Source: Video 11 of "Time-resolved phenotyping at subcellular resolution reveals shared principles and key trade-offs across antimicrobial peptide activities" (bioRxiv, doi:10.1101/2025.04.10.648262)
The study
The authors use time-lapse fluorescence microscopy to compare how different antimicrobial peptides act on E. coli, as single cells, in dense populations and in biofilms.

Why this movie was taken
It is the no-peptide control for the biofilm experiments, run in parallel under otherwise identical conditions. E. coli ATCC 25922GFP, a biofilm-forming clinical isolate carrying a GFP plasmid, was grown on glass for 3 h in static medium at 37°C and washed before imaging. Green: GFP, marking the cells. Magenta: SYTOX Orange, a dye used to report inner membrane permeabilization. Top left: GFP side view; bottom left: SYTOX Orange side view; right: top view with both overlaid. These are 3D renderings of deconvolved widefield z-stacks (40X objective, 0.6 µm steps), cropped to the central half of the field in x and y. One stack every 30 min; the printed clock runs from 00h 00m to 10h 00m. Scale bars 20 µm; colour bars give intensity in arbitrary units.

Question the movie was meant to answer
Without peptide, how do the amount and arrangement of cells and the SYTOX Orange signal behave over time?

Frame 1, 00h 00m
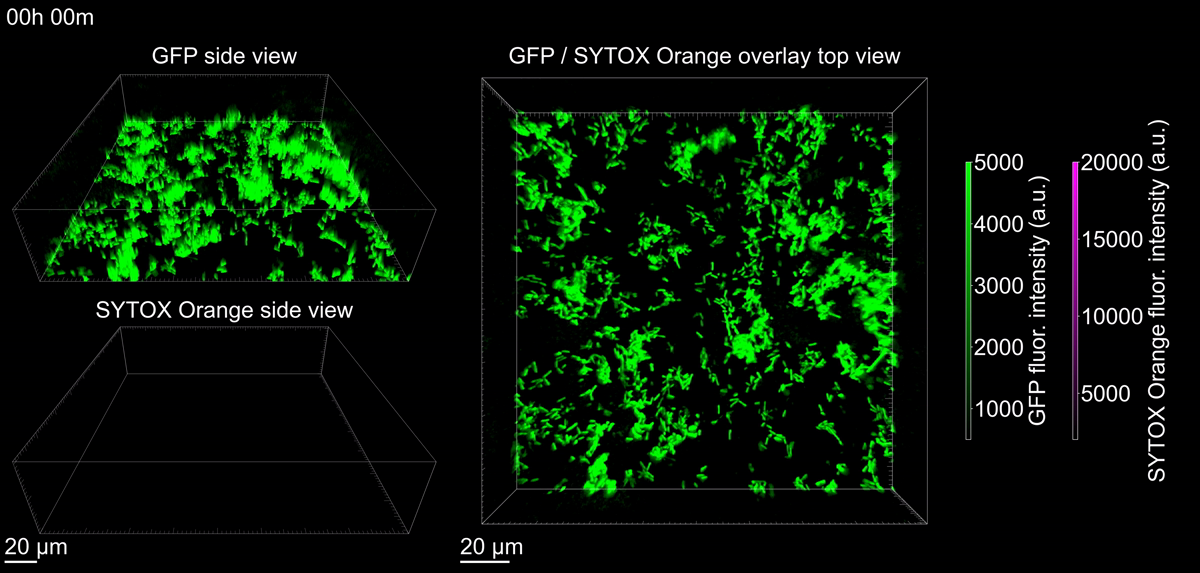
These E. coli have attached to glass and are at an early stage of biofilm formation. In other E. coli work, cells hold on with surface appendages such as fimbriae and curli, then divide in place while secreted matrix helps keep daughters together, so that attached cells grow into microcolonies and eventually a continuous layer. Each cell here makes GFP from a plasmid, so the signal reports where cytoplasm-filled cells are. SYTOX Orange, which intact membranes exclude, brightens on binding nucleic acid, so it would mark cells whose inner membrane has failed. With no peptide added, the movie tests what growth, crowding and nutrient use alone do to both signals.

After 3 h of static growth and a wash, the community is patchy: single rods and small groups lie flat between denser clumps several cells across, with much bare glass left. The side view shows the clumps rising only modestly above the surface, and axial blur probably exaggerates their height. The clumps could come from local division, from cells sticking together before or after landing, or both; one frame cannot separate these. No SYTOX Orange signal appears above the display threshold, so the attached population starts with essentially intact inner membranes.

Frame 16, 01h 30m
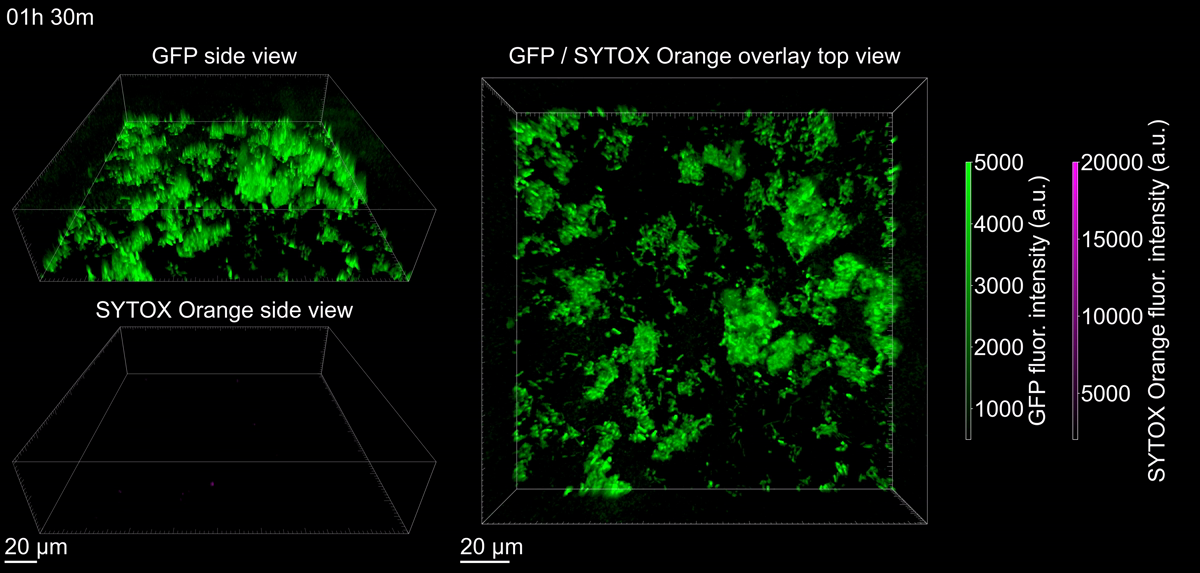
The attached cells are building compact microcolonies instead of spreading evenly over the glass. Several loose clusters fill in, widen and merge into dense patches, mostly after the first half hour, and the side view suggests they also thicken. Division within clusters probably supplies much of this biomass, but scattered rods change position and some areas between clusters thin out, so cell movement, detachment and recruitment into clumps likely contribute.

By 1 h 30 min cells outside the clumps look shorter than the earlier rods, with a median near 2.7 µm against 3.5 µm at the start. This would fit divisions outpacing elongation as growth slows, although tilted or dim cells would also look short. GFP per cell falls even as clumps enlarge, so brightness is a poor measure of biomass here. Dilution by division, or oxygen depletion slowing GFP maturation, could explain it; GFP does need oxygen to become fluorescent [PMC10623331]. Photobleaching is unlikely to be the main cause, because in the Tur1A-treated movie of the same study the attached cells, which barely expand, stay bright for hours. Leakage from failed membranes is unlikely too, because SYTOX Orange marks only a handful of specks at 1 h and about two by 1 h 30 min.

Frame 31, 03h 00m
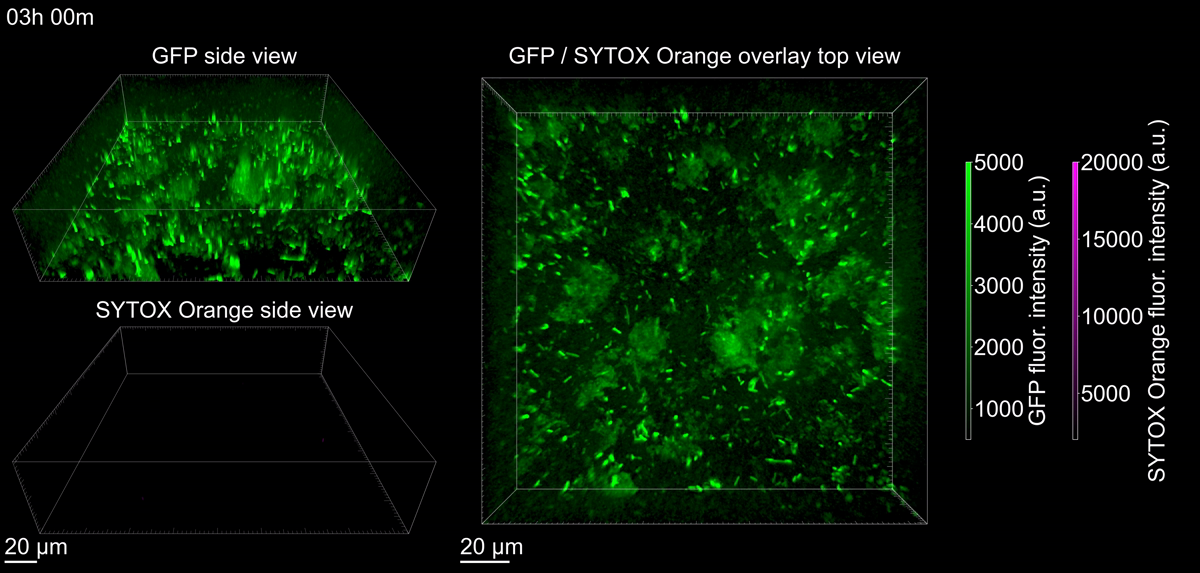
The community is splitting into two populations. Dim, rounded microcolonies remain anchored at their old sites, while scattered cells now occupy much of the glass between them. From about 2 h 30 min a minority of rods stand out as much brighter than their neighbours, and by 3 h GFP haze extends into the liquid above. The haze probably reflects growth of free-swimming cells, some perhaps shed from clumps, with exchange between surface and liquid, although out-of-focus light adds to it. It also softens the colony edges, so those edges need not mean erosion.

Most bright rods change position between frames, which fits recent arrivals, but one small group stays put and brightens, so expression or plasmid copy number may also differ among cells. Oxygen shortage inside clumps could keep GFP there dim, though many scattered cells are dim as well, so it is probably not the only cause. In another E. coli strain grown statically, high curli expression was confined to dense aggregates while flagellar genes showed the opposite pattern [PMC5050211]; a similar split between matrix-bound and swimming cells is possible here. The longer bright rods weaken my earlier suggestion of general growth slowdown. SYTOX Orange stays almost absent, so the dimming does not reflect widespread membrane failure.

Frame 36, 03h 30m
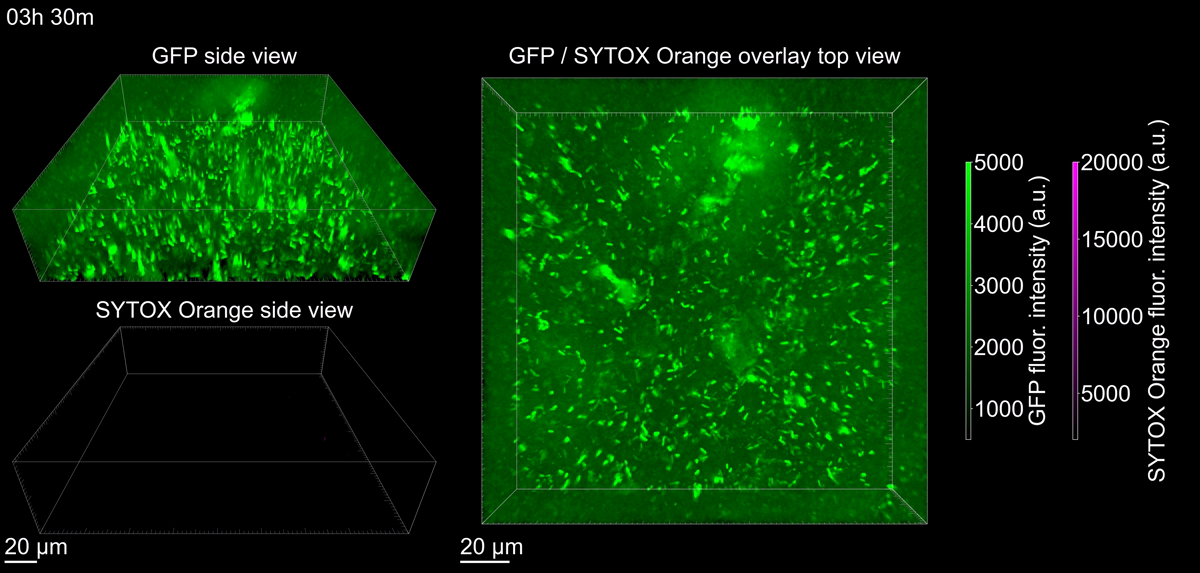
Free-swimming cells are now probably multiplying above the surface, and GFP haze rises sharply through the whole imaged volume, hiding the first microcolonies more than removing them. Between 3 h and 3 h 30 min the signal over the old colonies rises by only about a fifth, while between them it roughly triples, so both reach the same brightness and the colony outlines disappear. At least the largest colony still shows as a faint patch at its old site. Loss of individual colonies by dispersal or peeling is possible, but fading into the haze is not evidence for it. In the matrix-stained untreated movie of the same study, GFP outlines vanish at the same stage while the stained clumps stay in place, which favours masking.

Bright rods are now spread more evenly across the field, probably including newcomers from the liquid. Compact, irregular aggregates also appear, one beside an old colony and others forming a string that seems to extend above the surface. They could be flocs arriving from the liquid or pieces lifted from a clump, and their brightness shows that crowding alone does not make cells dim.

GFP released by lysis cannot be excluded as part of the haze, but SYTOX Orange remains essentially absent, so growth of intact cells is the better reading.

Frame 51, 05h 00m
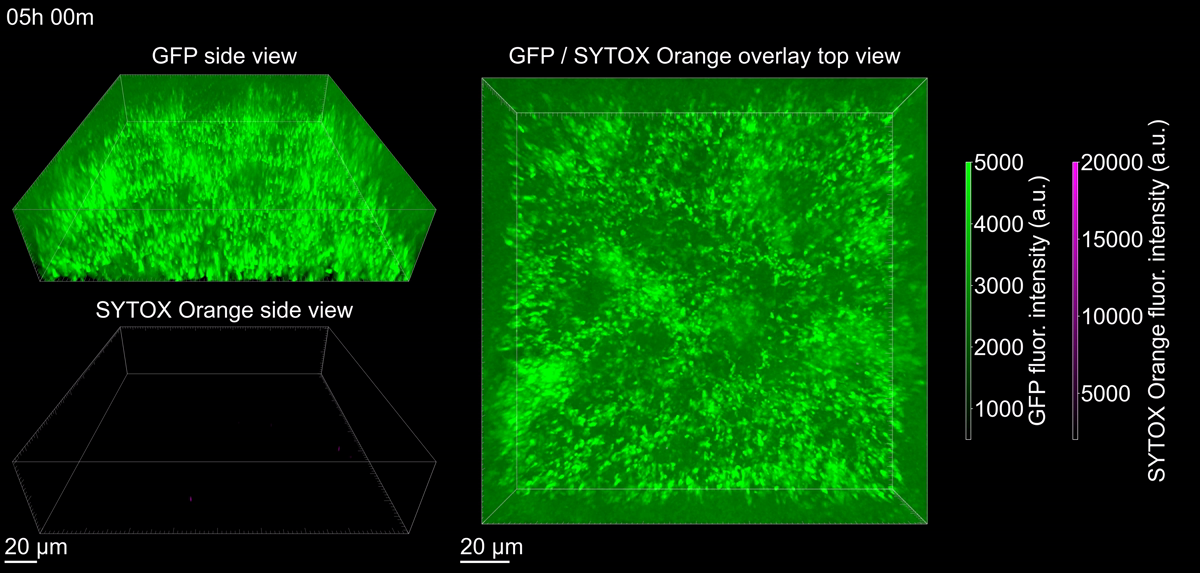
Bright cells build a denser layer around the original microcolonies: between 3 h 30 min and 5 h they fill the glass between the old colonies but remain sparse over them. By 5 h bright cells cover about half as much area over the old colony sites as on the glass away from them, and several colony outlines return as darker patches in the layer. The colonies therefore very probably stayed in place as dim, already occupied ground; vacated glass should have filled like its surroundings. Dim GFP there could come from oxygen shortage, slow metabolism or plasmid loss. Cells leaving behind a sheet of matrix is an alternative.

Because the gain is spread over the open surface, settlement from the now cell-rich liquid probably contributes alongside division of attached cells. Many bright cells look short and round, which would fit slowing growth, although tilted or end-on attachment would look similar.

From 4 h 30 min, broad, soft-edged mounds emerge, mostly between the old colonies. One holds its position through 5 h, suggesting an anchored cluster, while the compact aggregates seen at 3 h 30 min lose their outlines. Blur along the depth axis exaggerates the layer's thickness. SYTOX Orange marks only a few specks; one stays in place from 4 h to 5 h, probably a single attached cell with a failed membrane.

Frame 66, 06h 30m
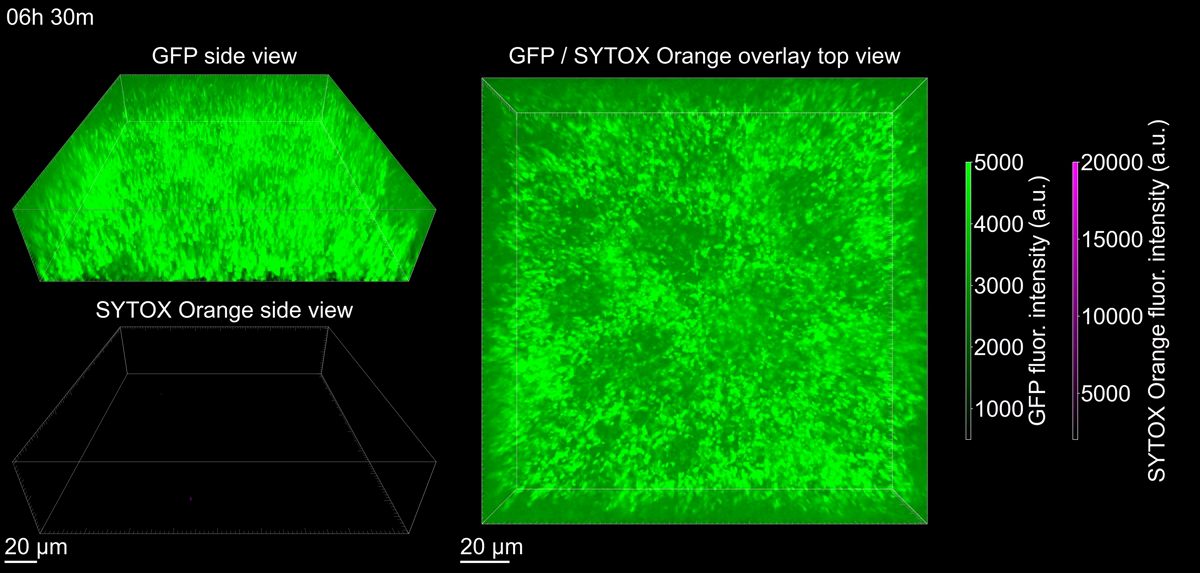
The community now thickens in place: cells accumulate steadily on the layout already present at 5 h. The soft-edged mounds keep their positions while the layer between the old colonies becomes denser. This persistence strengthens the case for anchored clusters that form beside the first colonies without replacing them. Local division and continued settlement probably both contribute, with secreted matrix perhaps helping to hold the mounds.

The areas poor in bright cells also persist, and they match the outlines the microcolonies had at 2 h to 2 h 30 min. They are therefore unlikely to be bare glass; the first colonies probably survive there as dim cells and matrix. In the matrix-stained untreated movie, stained clumps likewise stay put while GFP over them lags behind. Diffuse GFP rises over these sites too, but light from suspended cells above contributes.

GFP rises in the overlying liquid, fitting more suspended cells, but slower division would also let GFP build up in each cell, so brightness cannot be read directly as biomass. One SYTOX Orange speck remains in place through 6 h 30 min, a second lasts from 5 h to about 6 h, and a few others appear only around 6 h. Crowding therefore still causes little detectable permeabilization.

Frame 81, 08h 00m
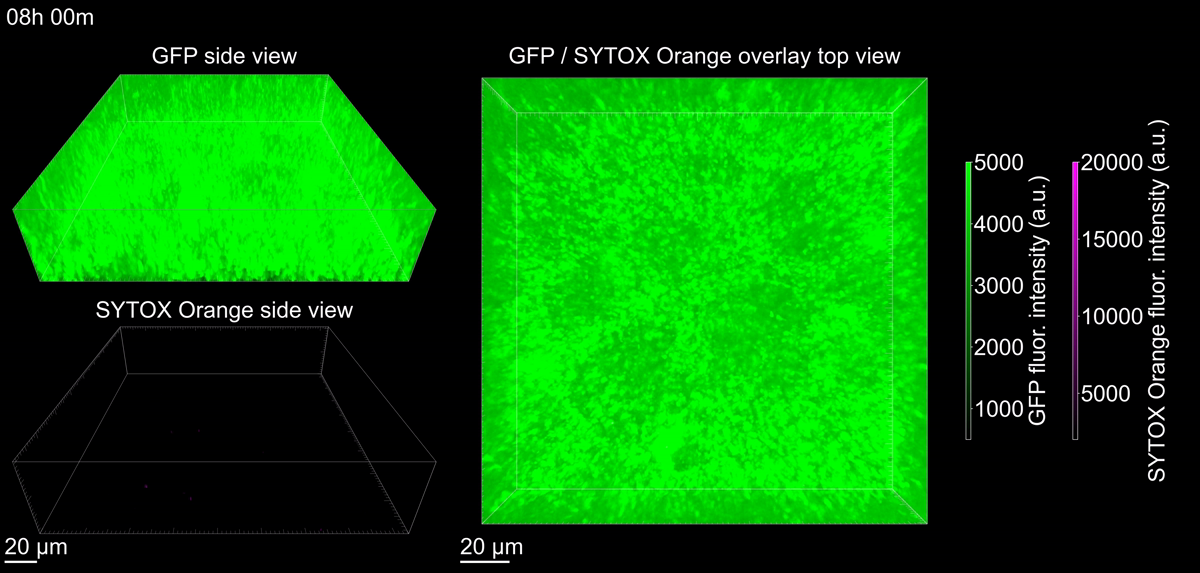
GFP rises through the whole imaged volume, slowly at first and fastest after 7 h 30 min, and begins to blur the contrast between the dense layer and the first colonies. The largest mounds hold their places, which supports anchorage. The areas poor in bright cells lose contrast but keep the positions of the original microcolonies, so those colonies probably remain embedded as dim ground. Some cells may settle or divide over them, but much of the gain is diffuse and extends into the liquid, so out-of-focus light from suspended cells must contribute. One compact bright cluster appears beside an old colony between 7 h 30 min and 8 h, too suddenly for local division alone, so it probably drifted in.

A rise this widespread need not mean an equal jump in cell number. If growth is slowing, as in dense E. coli cultures nearing stationary phase, stable GFP would be diluted less and accumulate in each cell. Brightness near the display ceiling also hides further gains in the densest areas.

SYTOX Orange shows only a few faint specks. The one first seen at 4 h is still at the same spot but has dimmed to about half, as expected if its dye bleaches or its DNA is slowly lost. The crowded cells therefore still largely keep intact inner membranes, and widespread lysis is an unlikely source of the haze.

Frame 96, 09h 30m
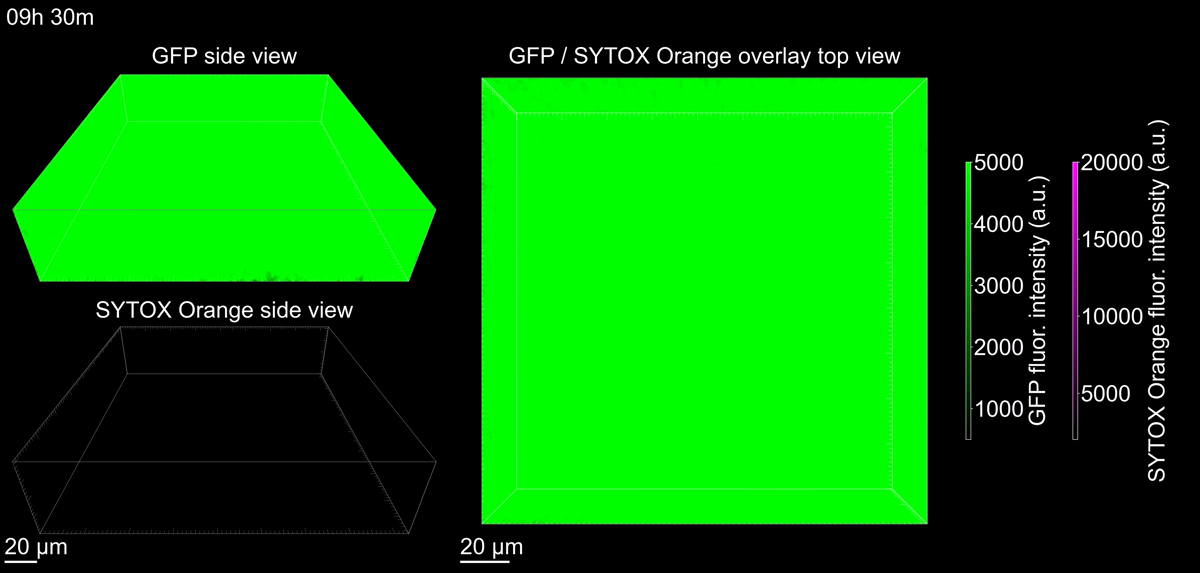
The community keeps gaining GFP until its architecture can no longer be read. The areas poor in bright cells are still recognizable at 8 h 30 min and survive as small dim gaps at 9 h, still mainly at the sites of the first microcolonies. Those sites thus stayed distinct for as long as the display allowed. By 9 h 30 min nearly the whole volume, including the overlying liquid, exceeds the display ceiling, with faint dim spots left mainly along its lower edge. The mounds and old colonies may well persist, but uniform brightness does not show that cells have packed the volume solidly. More attached and suspended cells, more GFP per cell as growth slows, and out-of-focus light could all contribute, and clipping prevents separating them or telling whether growth has stopped.

The remaining SYTOX Orange specks dim further, and none is clear from 9 h. The longest-lived one fades gradually in place, which fits dye bleaching or slow loss of stainable DNA better than sudden detachment; membrane repair need not be involved. Without peptide, even this dense population shows no detectable wave of inner-membrane failure, though dye exclusion does not prove that every cell is still growing.

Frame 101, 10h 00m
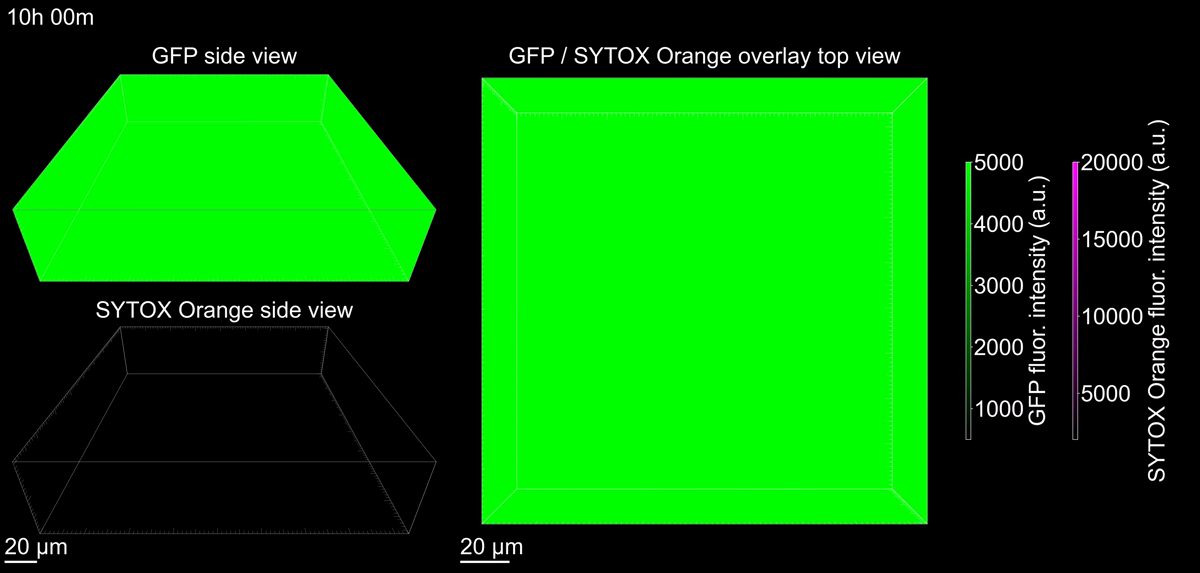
The population may still be gaining GFP at 10 h, at least where it had lagged: the last faint dim spots, near the edges of the imaged volume at 9 h 30 min, now also exceed the display ceiling. Continued growth, GFP building up in slowly dividing cells, or more light from suspended neighbours could each close those gaps. Everywhere else the signal was already clipped, so neither a growth plateau nor the fate of the mounds and first colonies can be judged.

SYTOX Orange remains undetectable in its own view, where GFP cannot mask it. Without peptide, then, the first colonies dimmed and were hidden by a growing free-swimming population, bright cells built a dense layer around their footprints, and permeabilized cells stayed rare. A broad SYTOX Orange rise in a matched peptide-treated biofilm would therefore be hard to blame on crowding or nutrient depletion alone. In the LL-37-treated movie of the same study, many specks are still visible at 10 h in a similarly bright population, so high GFP or density does not by itself abolish the stain. Fading GFP outlines alone would be weak evidence of killing or detachment, because untreated colonies also fade from view here.

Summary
Attached E. coli build microcolonies first, and then a free-swimming population and a layer of bright cells develop around and above them. At 0 h, rods and small clumps share the glass with bare areas. By 1 h 30 min the clumps have merged into microcolonies, while GFP per cell falls. By 3 h, dim, rounded colonies sit among scattered bright rods. Between 3 h and 3 h 30 min GFP in the liquid rises sharply and the dim colonies disappear into it, more by masking than by loss. From 3 h 30 min to 5 h, bright cells fill the glass between the old colonies, and new mounds appear from 4 h 30 min. The colony outlines return as areas poor in bright cells that keep their places to 9 h, so the first colonies very probably remain as dim ground. The larger mounds also hold their positions to 8 h. GFP then exceeds the display ceiling almost everywhere by 9 h 30 min. More cells, GFP accumulating in slowly dividing cells and out-of-focus light could all contribute. SYTOX Orange marks only rare, mostly faint specks, so detectable inner-membrane failure stays exceptional.

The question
The movie answers this partly. For SYTOX Orange the answer is fairly clear: no signal at 0 h, a handful of specks at 1 h, isolated ones in frames such as 5 h and 8 h, and none visible at 10 h or in the later footage to 23 h. Treated biofilms of the same study show tens to hundreds of specks on the same scale, including a similarly bright LL-37-treated one at 10 h, so a comparable wave of permeabilization would have been seen; staining below the display threshold could still be missed. For arrangement, the 0, 3, 5 and 6 h 30 min frames show patchy clumps, dim colonies, and a bright layer formed around the old colony footprints. For amount, the population clearly becomes denser, but changing GFP per cell prevents counting, and clipping hides amount and structure at the end. One field also cannot show reproducibility, although the matrix-stained untreated movie follows the same course.

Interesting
1. The first colonies vanish from view within 30 min (3 h to 3 h 30 min), yet their outlines reappear from about 4 h 30 min as areas poor in bright cells and last to 9 h. In the matrix-stained untreated movie, stained clumps stay in place throughout. I am confident that the sites persist, less so about how many cells remain in them; cells could have left their matrix behind. A membrane or DNA counterstain independent of GFP and confocal imaging would tell.

2. At 3 h, bright rods sit among dimmer cells and dim colonies. Oxygen-limited GFP maturation, plasmid loss or copy number, or recent arrival from the liquid could contribute; photobleaching is unlikely, because cells in the Tur1A-treated biofilm stay bright. I am confident of the difference, not its cause. A chromosomal reporter, an oxygen-independent fluorescent protein and single-cell plasmid counts would test it.

3. New bright mounds form mostly between the old colonies and stay put. They may be later settlers that anchor where the glass is still free, or crowding may simply hold them in place; my confidence is low to moderate. Curli and cellulose staining, mutants, controlled flow at 3 h and 7 h, and differently coloured early and late cells would test this.

